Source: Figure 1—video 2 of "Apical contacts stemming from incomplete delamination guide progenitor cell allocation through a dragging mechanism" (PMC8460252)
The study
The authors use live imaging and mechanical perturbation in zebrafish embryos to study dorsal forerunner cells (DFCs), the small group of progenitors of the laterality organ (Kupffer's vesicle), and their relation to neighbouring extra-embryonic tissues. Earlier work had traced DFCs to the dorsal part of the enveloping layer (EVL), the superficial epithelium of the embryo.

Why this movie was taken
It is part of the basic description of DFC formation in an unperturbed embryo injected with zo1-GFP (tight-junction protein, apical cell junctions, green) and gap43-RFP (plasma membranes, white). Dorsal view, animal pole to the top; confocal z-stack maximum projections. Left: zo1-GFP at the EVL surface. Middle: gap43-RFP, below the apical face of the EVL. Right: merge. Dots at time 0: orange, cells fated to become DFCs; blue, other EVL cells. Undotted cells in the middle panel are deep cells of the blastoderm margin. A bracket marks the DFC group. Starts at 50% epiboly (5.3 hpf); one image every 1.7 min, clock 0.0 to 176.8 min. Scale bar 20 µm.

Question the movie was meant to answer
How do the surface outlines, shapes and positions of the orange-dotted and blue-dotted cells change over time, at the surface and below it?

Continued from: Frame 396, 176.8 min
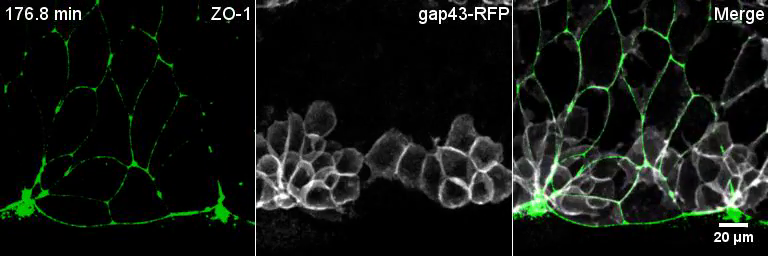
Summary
DFC progenitors begin as EVL epithelial cells, shrink their apical faces and move their bodies beneath the sheet while staying attached to it. At 0 min most apices are open but on the whole smaller than those of EVL-fated cells, and one is already a slit over a broad body. Between 0 and 51 min several apices narrow one by one, probably through actomyosin-driven junction shortening, and by 58 min some are compact ZO-1 foci. The larger triangular progenitor follows more slowly, its body clearly wider than its apex by 70 min. Meanwhile the sealed EVL keeps advancing over the yolk. Shared travel suggests that apical attachment tows the DFCs, leaving the deep cells behind across a gap that widens from about 70 min, although active crawling is not excluded. Between 76 and 165 min more apices crowd into multicellular foci, their bodies fanning out beneath. Protrusions bridge a gap between DFCs at about 104 min, lose contact by 127 min and bridge it again from 148 min, and by 176.8 min the bodies form a nearly continuous chain. Above the bridging cells the ZO-1 link breaks up at the end, but complete apical detachment is never demonstrated.

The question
The movie answers this partly, and clearly for the overall pattern. DFC-fated cells start with outlines that overlap with, but tend to be smaller than, those of EVL-fated cells (0.0 min), then lose apical area unevenly and asynchronously (23.8, 51.0, 76.5 min) until many apices merge into dense ZO-1 foci (141.1, 176.8 min). Their bodies stay sizeable, become flask-like and lie beneath the EVL, largely animal to their apices. EVL-fated cells mostly keep broad faces, and some widen or elongate over the shrinking ones. Both groups move vegetally together. The dots mark only time 0, crowding obscures individual lineages, and projections hide depth and necks, so many apex–body pairings and any final detachment remain uncertain.

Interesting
1. ZO-1 puncta, probably in the YSL, are present from about 24 min, become much denser beside the constricted border apices by about 90 min, and condense against that focus from about 120 min. This could be tension-dependent recruitment that reinforces the attachment. The accumulation is clear, its layer and cause less so. Laser-cutting the junction or inhibiting YSL myosin, while tracking puncta, would test this.

2. One DFC bridges the same gap twice. A sheet-like protrusion makes contact at about 104 min, the strand it leaves fragments by 127 min and the gap widens to about 20 µm by 130 min; a second lobe (134–141 min) leads to a contact that lasts from 148 min. Protrusion and adhesion may join clusters that apical constriction gathers separately. My confidence is moderate. Mosaic actin and E-cadherin reporters, with Rac or cadherin disrupted only in DFCs, would test it.

3. The ZO-1 link left by the former triangular apex and its slit-like neighbour, continuous at 141.1 min, breaks into spots and loses over half its signal by 176.8 min, while the nearby border brightens and the foci stay strong. Some DFCs may release earlier than others. The local loss is clear, but its meaning is only moderately certain, because projections cannot show whether a neck persists. Single-cell membrane labelling with longer, depth-resolved imaging would show this.

